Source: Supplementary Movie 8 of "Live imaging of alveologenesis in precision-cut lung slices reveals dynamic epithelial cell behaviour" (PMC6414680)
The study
The authors cut 300 µm slices from agarose-inflated lungs of postnatal C57BL/6 mice, keep them alive in culture and film them for many hours, to see how cells behave while alveoli (the gas-exchange airspaces) are forming.

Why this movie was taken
It is part of the basic description of cell behaviour in untreated slices from postnatal day 3 mice. Live labels are an EpCAM-FITC antibody marking epithelial cell membranes (shown in red) and SiR-DNA marking the nuclei of all cell types (cyan). This is a single panel of raw widefield fluorescence (40x objective, not deconvolved), so out-of-focus haze is expected. One image every 15 min; the printed clock runs from 00:00:00 to 14:45:00 (h:min:s). Scale bar 50 µm. 'a' marks alveolar airspaces; dashed white circles with yellow arrows mark two regions of interest, A and B.

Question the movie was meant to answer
What, if anything, changes in the arrangement of cells and spaces over these hours, particularly inside regions A and B compared with the surrounding tissue?

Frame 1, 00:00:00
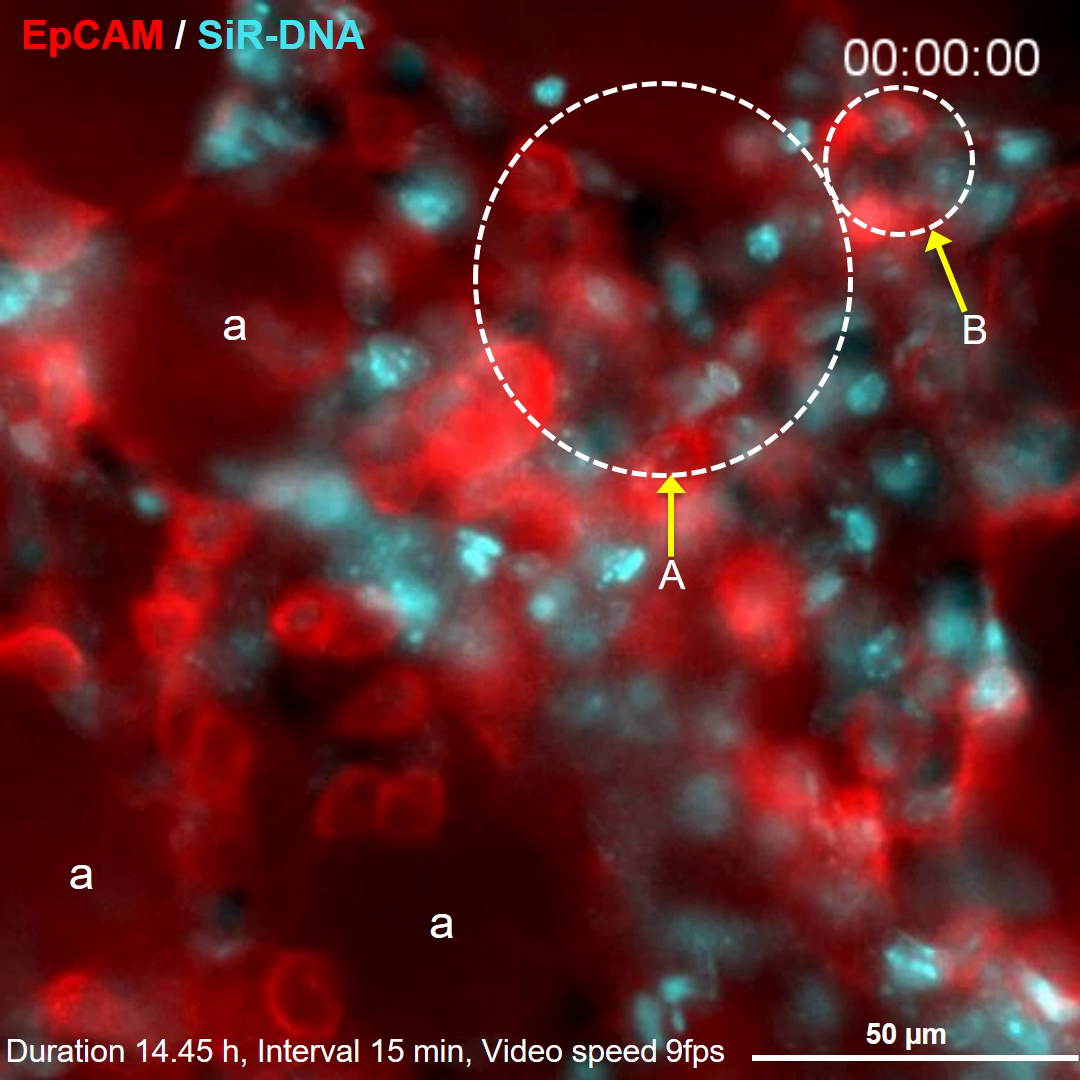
This is the distal lung of a three-day-old mouse, kept alive as it enters alveologenesis, when wide saccules give way to smaller gas-exchange units. Thick walls separate the airspaces at this age. Epithelium lines them: flat type 1 cells for gas exchange and cuboidal, surfactant-making type 2 cells. Inside lie capillaries, fibroblasts and immune cells. In other work, elastin-secreting myofibroblasts lay down new septa (PMC10987733), although later live imaging of slices instead favours epithelium ballooning out through mesenchymal rings (PMC11949025). The movie asks whether cells visibly rearrange to make or reshape spaces without breathing movements or blood flow.

At the start, the larger airspaces are already open, and rounded EpCAM-outlined cells, probably type 2, sit singly, in pairs and in short rows along their walls. Nuclei without a clear EpCAM outline crowd the thick tissue between and are probably mostly mesenchymal or endothelial, though widefield haze makes some assignments uncertain. Region A, nearly 60 µm across, holds loosely mixed epithelial and other cells, with a strongly EpCAM-positive cluster at its edge. It has no large lumen, but an EpCAM-poor patch about 10 µm across already lies near its top. In B, about 23 µm across, EpCAM-rich cells partly surround a dimmer centre, perhaps a small lumen or just a gap between cells.

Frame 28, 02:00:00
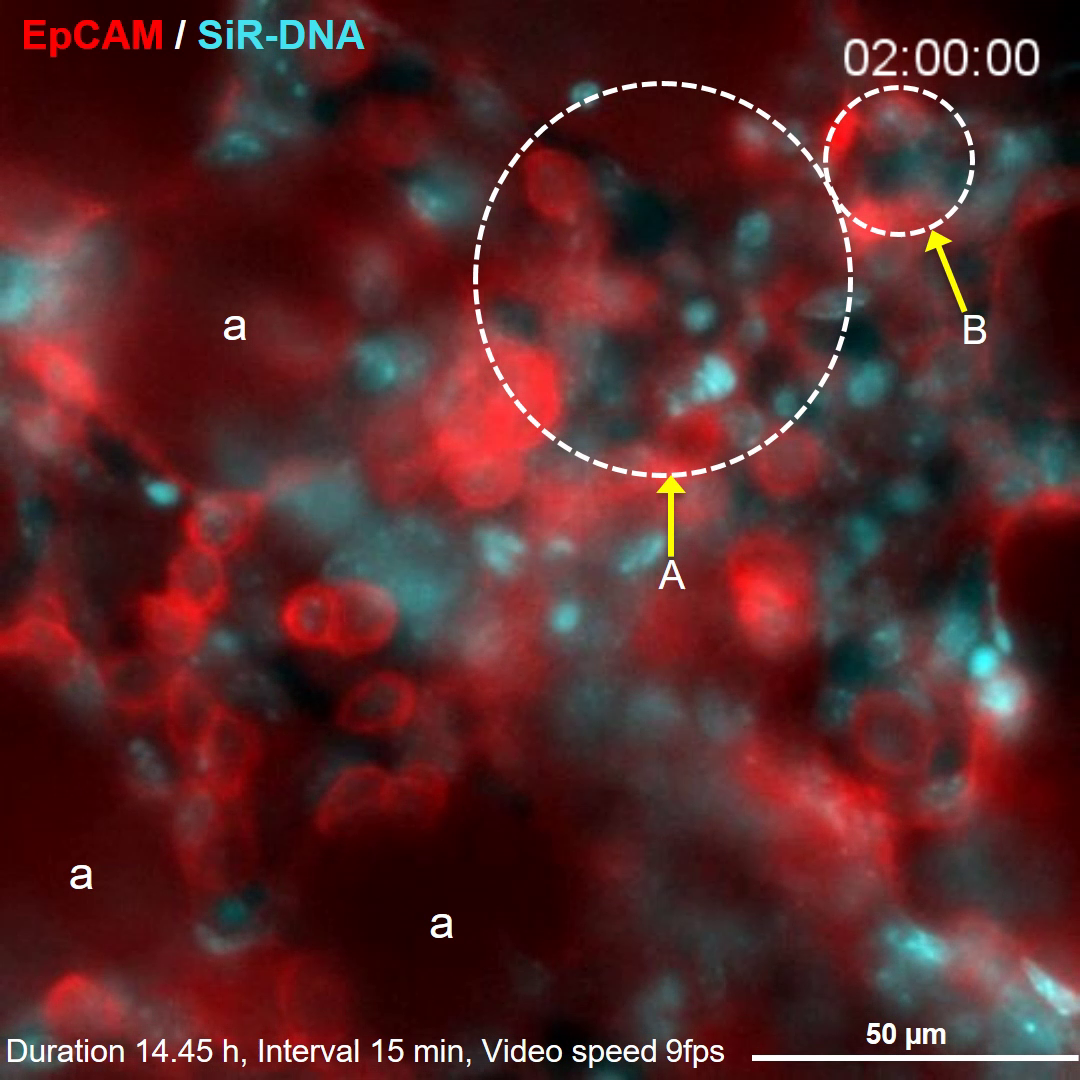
The tissue keeps its architecture over these first two hours, while some cells within the thick walls appear to shift locally. The labelled airspaces stay open, and type 2-like cells along their walls mostly keep their neighbours. Several EpCAM outlines sharpen while other cells blur, most of it in two steps, before 00:15 and between 01:45 and 02:00, so the slice probably settled relative to the focal plane. Newly distinct cells, such as the rounded one beneath the cluster at A's edge, are therefore not evidence of division or arrival.

Inside A, an elongated nucleus near the centre fades and a rounder one becomes visible just below it by 01:00. This could be one cell moving or rounding, or two cells at different depths. The strongly EpCAM-positive cluster stays in place. The EpCAM-poor patch near A's top shrinks a little and then regains its starting size by 02:00, so no net opening has occurred there yet, and no continuous epithelial border surrounds it. In B, EpCAM-rich cells still curve around one side. EpCAM haze over the centre is falling by 02:00, but SiR-DNA signal from neighbouring nuclei spreads across it, so whether the space is empty cannot yet be judged.

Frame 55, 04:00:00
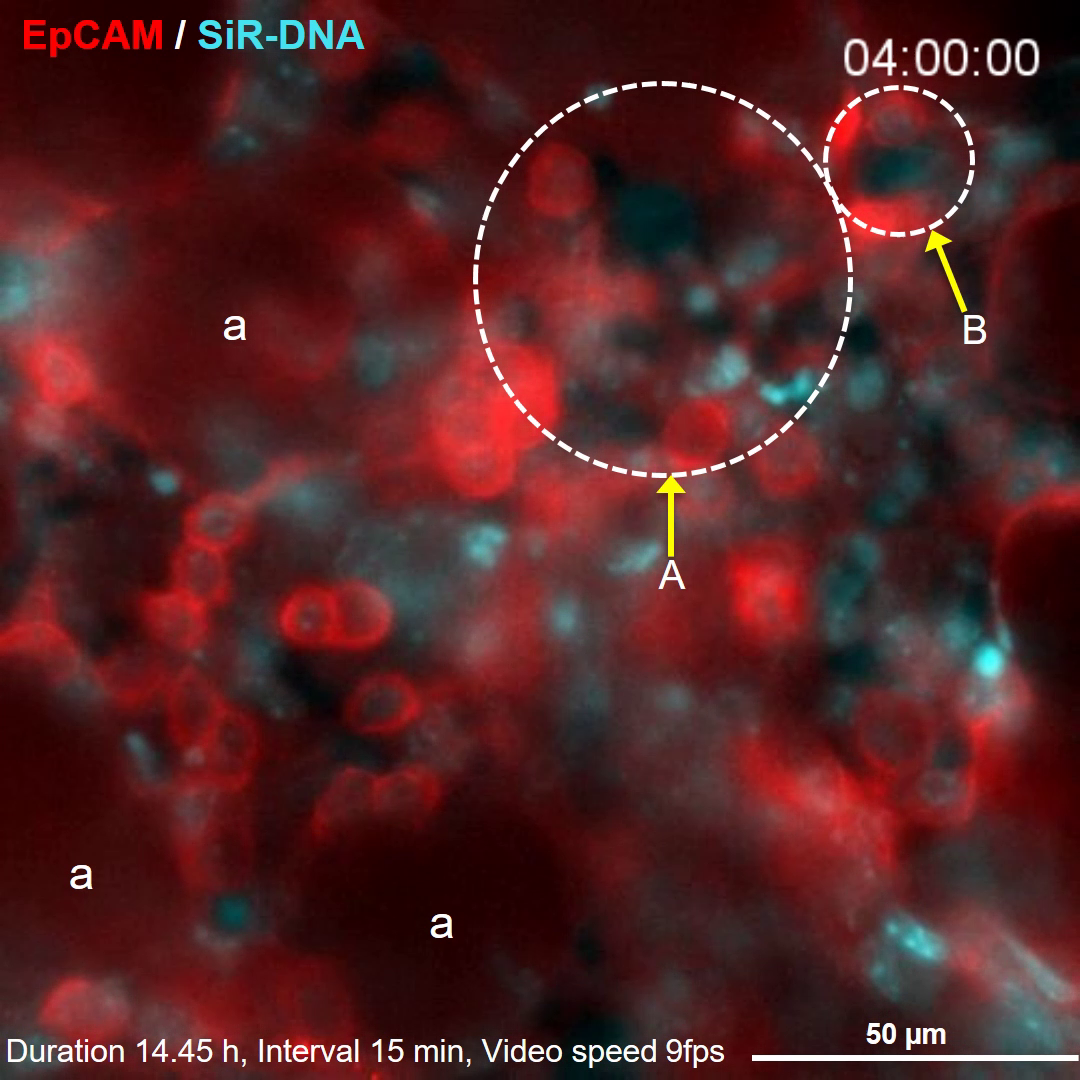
An EpCAM-poor space in A now enlarges, and a smaller one clears in B, while the surrounding airspaces and the rows of type 2-like cells keep their arrangement. In A, the rounded gap beside an EpCAM-positive cell near the upper edge roughly doubles in area and reaches about 12–13 µm in width, and dim pockets next to the bright cluster become more distinct. In B, the centre clears into an oval about 10 by 5 µm between EpCAM-rich cells, as the nuclei beside it fade. Cells may be separating around fluid-filled spaces. The focal plane shifts abruptly between 02:30 and 02:45, but A's gap grows on either side of that jump rather than during it, so focus alone is a poor explanation for it.

The signal in these gaps is smooth and dim, unlike textured nuclei, which favours spaces over cells lying in the plane.

Nearby cells are more mobile: an elongated nucleus in A shifts and tilts late in the interval, and a bright, irregular one appears at A's edge by 03:15, possibly a migrating immune cell or condensing chromatin.

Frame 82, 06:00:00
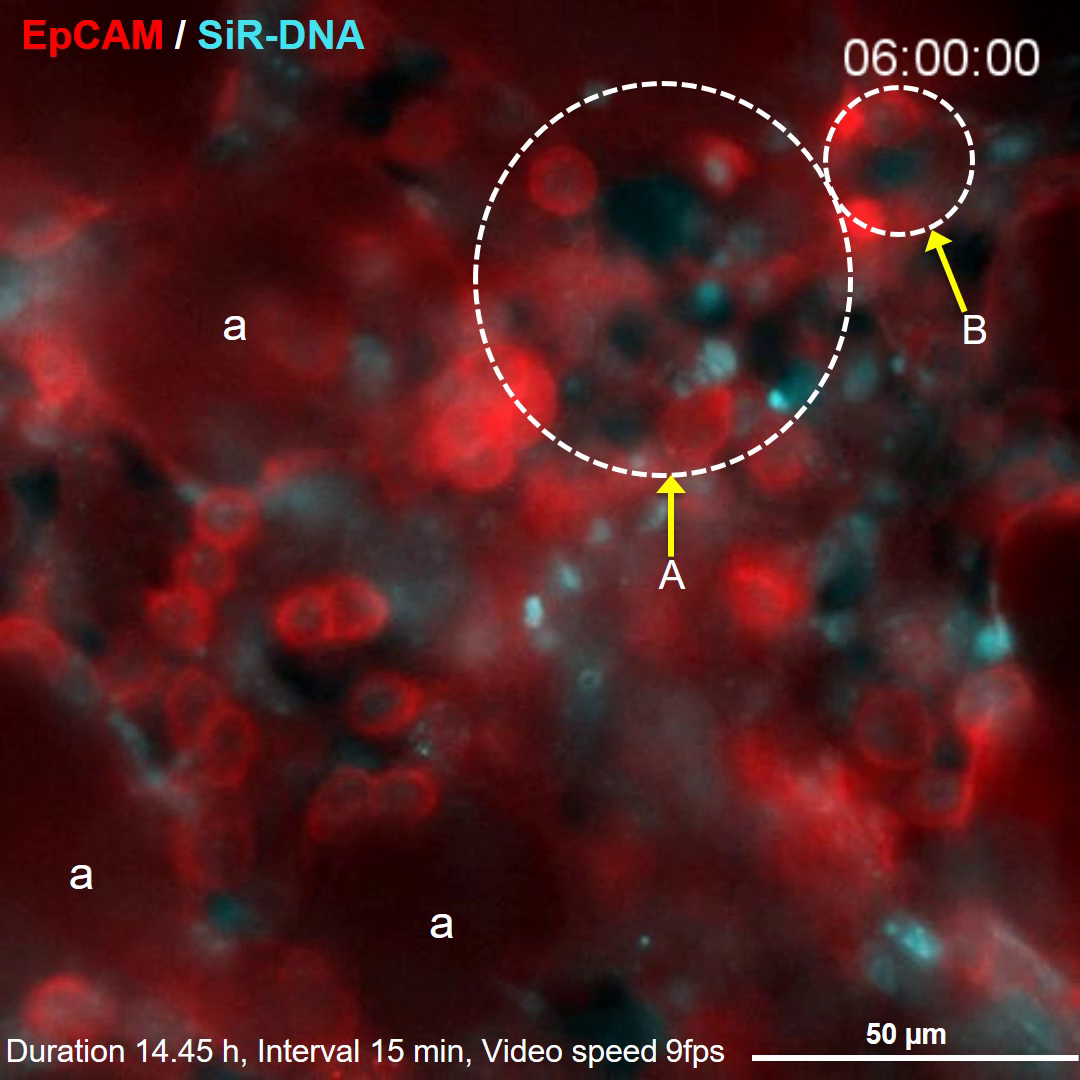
The tissue in A continues to open, but now around its lower pockets and the side toward B rather than at the upper gap. Its EpCAM-poor area rises by about 40%, as several separate pockets clear without forming one space. The upper gap holds its size, losing the narrow tail beside its EpCAM-positive neighbour and becoming more compact, about 14–15 µm across. Cells could be parting, or fluid collecting between them, but without a continuous EpCAM border these could be early airspaces, capillary lumens or interstitial gaps. Dark gaps also sharpen outside A, so tissue loosening or focus drift may contribute. B first widens slightly, then its opening loses about half its area after 05:30 as its EpCAM rim weakens, so that space is not yet stable in this plane.

The bright nucleus at A's edge draws in from a lobed strand to a compact spot beside a smooth, dim body. That makes dying-cell chromatin condensation more likely, though a turning leukocyte remains possible. A small EpCAM-positive cell becomes distinct near A's top by 05:30, perhaps rising into focus. Below A, nuclei rearrange most between 05:30 and 06:00, suggesting motile non-epithelial cells.

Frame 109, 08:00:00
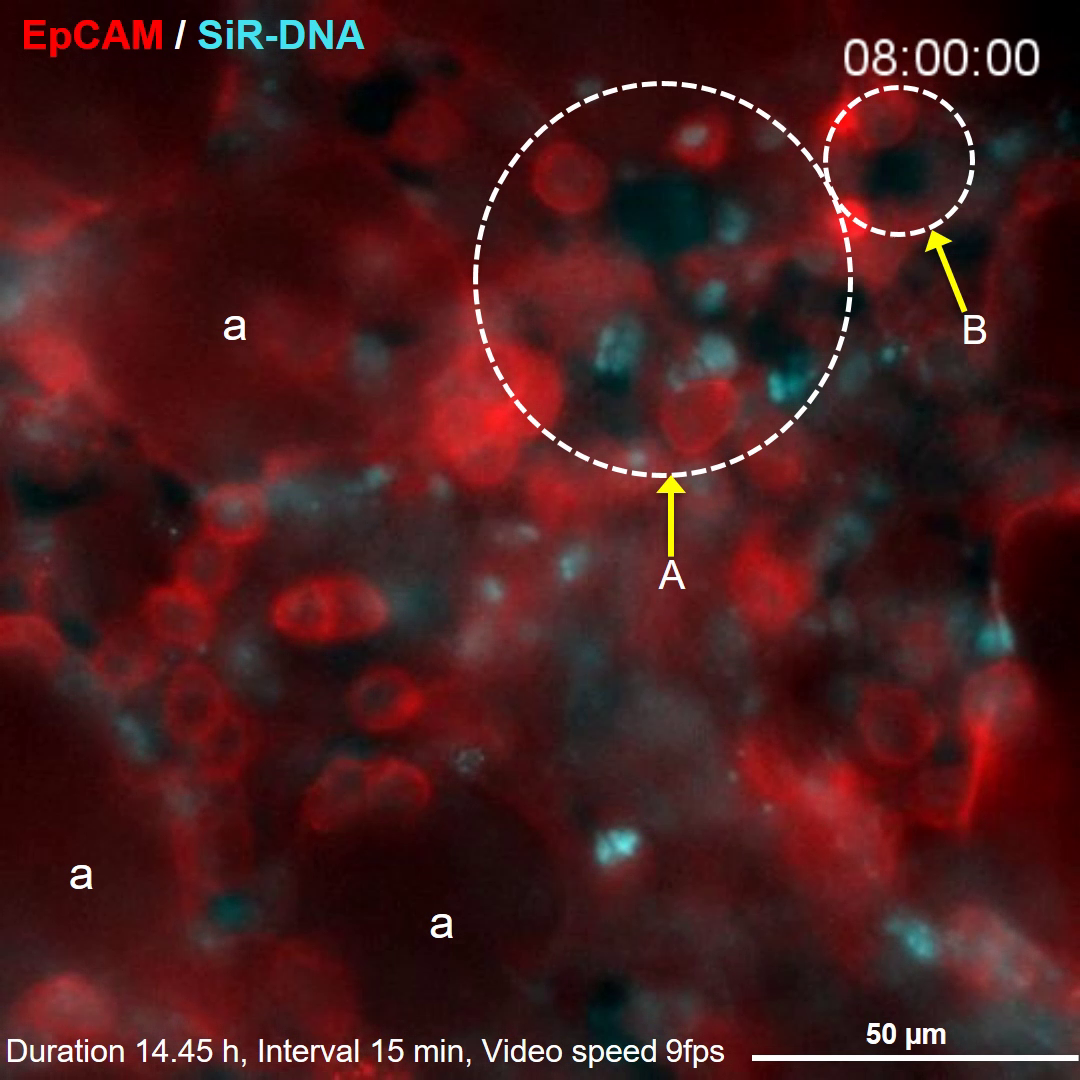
The tissue's epithelial framework holds while mobile non-epithelial cells reorganise around it. In A, the upper gap grows only slightly, to about 15–16 µm. The small EpCAM-positive cell above it shifts roughly 5–6 µm and changes shape between frames, so it is more mobile than the type 2-like cells around it; the gap still has no continuous EpCAM border.

The lower pockets are less stable: a textured, EpCAM-negative nucleus emerges at one site from 07:45 and is distinct by 08:00, after only diffuse signal there, leaving a dark space just beneath. A motile cell probably moved in or rose into focus, so these pockets are not simply clearing into lumens. B's centre clouds with nuclear signal around 07:00 and then clears to a rounder opening about 8–10 µm across, larger than before it narrowed.

The compact nucleus at A's edge becomes lobed again after 07:15. That reversal weakens my dying-cell reading and favours a leukocyte, though nuclear fragmentation remains possible. Below A, bright nuclei change shape and position between successive frames, and another, bilobed, appears by the lower airspace at 06:45 and is still there at 08:00. Leukocytes probably account for much of this fast movement, but no marker identifies them.

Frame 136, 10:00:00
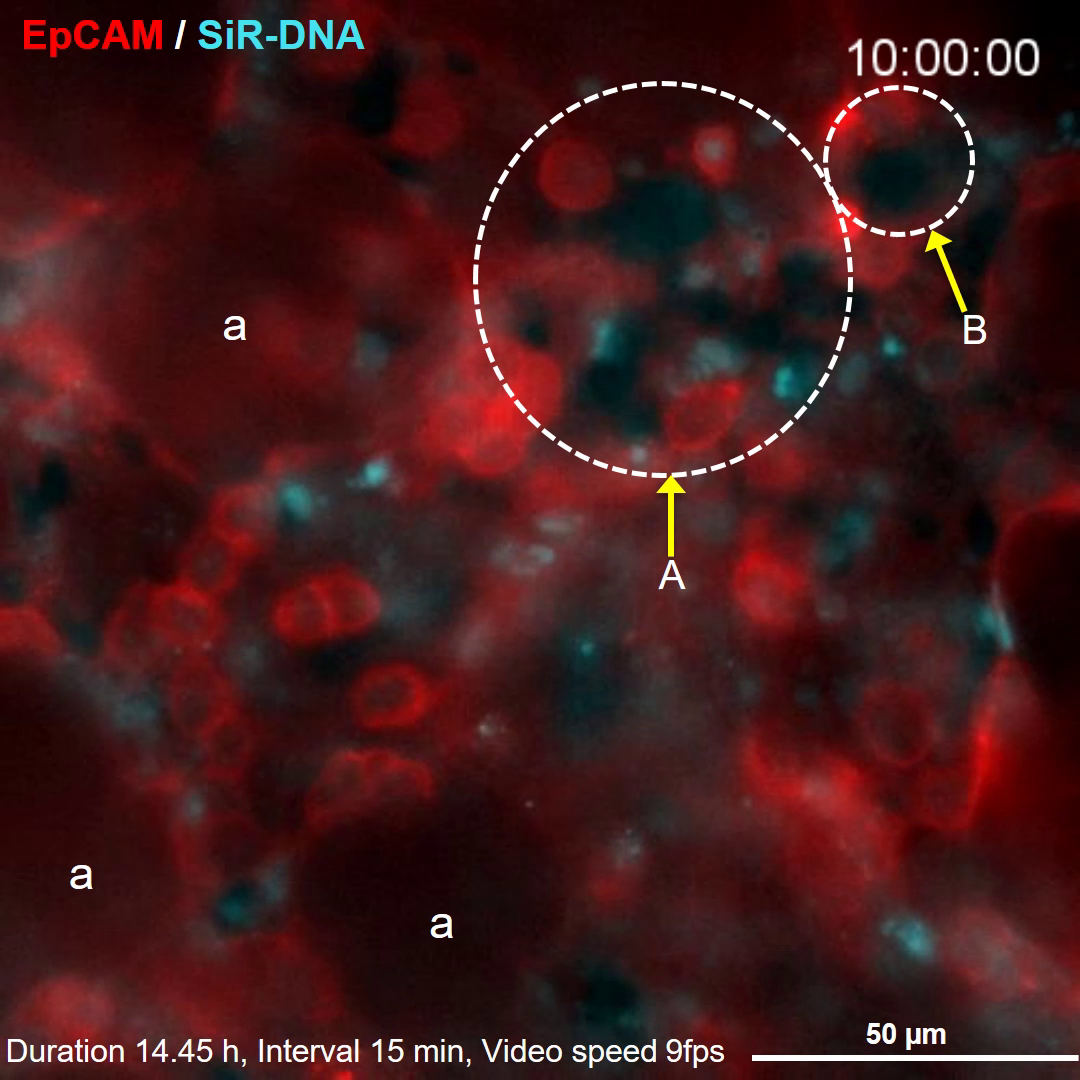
The spaces in A are now expanding and beginning to join, while the type 2-like cells along the large airspaces hold position. The upper gap lengthens only slightly, to about 17 µm. The larger change is lower down: the textured nucleus noted at 08:00 narrows as the space beneath it deepens, and pockets on the side toward B run together into an irregular dark network whose narrow, still hazy neck reaches the upper gap by 10:00. The EpCAM-positive cell beside them stretches and tilts, as if its contacts or surroundings are being remodelled. Cells parting or fluid entering could explain this; without a continuous epithelial border, it is not yet an alveolus.

B opens most in this interval: its EpCAM-poor area nearly doubles, chiefly between 08:00 and 09:00. The small EpCAM-positive cell above A's upper gap moves back toward its earlier place, so its previous shift was wandering rather than lasting separation.

The bilobed nucleus by the lower airspace breaks into faint specks by about 09:00, leaving focus or fragmenting. A nucleus below A shows parallel bars at 08:15 and a ring by 09:30. Mouse neutrophil nuclei are frequently ring-shaped (PMC1310526), which supports leukocytes there, although the bars could also be a division.

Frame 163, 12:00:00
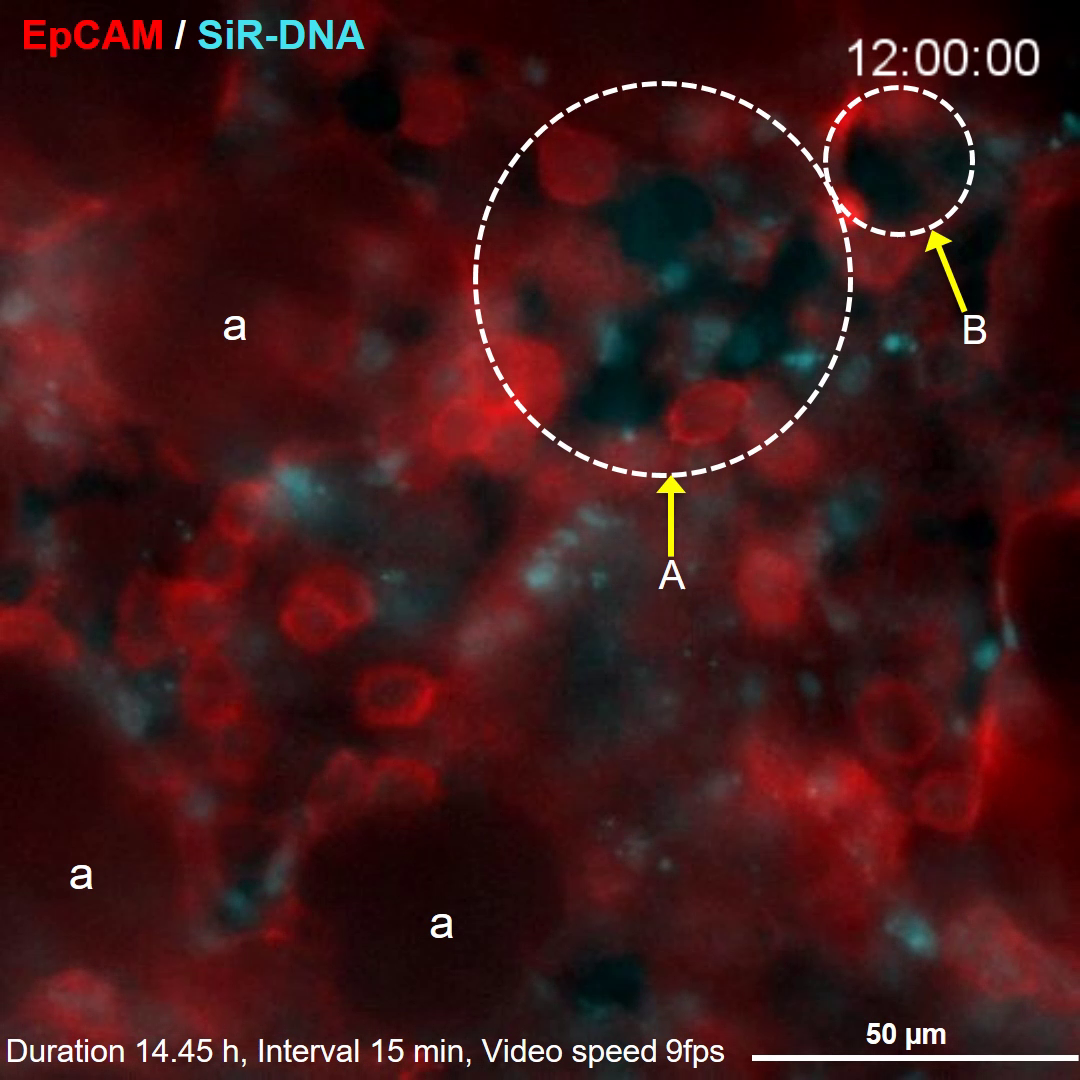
The lower spaces in A keep opening, and a narrow neck links them to the upper gap. The cavity beside the type 2-like cell near A's lower edge grows by about half, mostly by 11:00, and the pockets toward B deepen into an elongated branch. The upper gap's main body holds at about 16–17 µm, becoming taller and rounder, as a cavity might under fluid pressure. From about 10:30 to 12:00 low-EpCAM channels run from it toward both lower spaces, with a small nuclear body sitting in the neck. Fluid entry and cell separation both remain possible.

The small EpCAM-positive cell above the upper gap travels about 12 µm along A's upper edge between 10:45 and 11:30, turns back slightly by 11:45, then blurs. Its neighbours stay put, so it is moving, but epithelial cells in similar slices rarely cover that distance in 13 hours (PMC7658195). A leukocyte carrying antibody is therefore a real alternative.

An isolated type 2-like pair in the wall rotates: its shared boundary swings by about 45° while the two cells stay joined and sharply outlined.

B's centre becomes irregular and its upper rim weakens, without clear growth. Below A, the ring-shaped nucleus gives way to a row of bright nuclear spots, either mobile leukocytes or fragments.

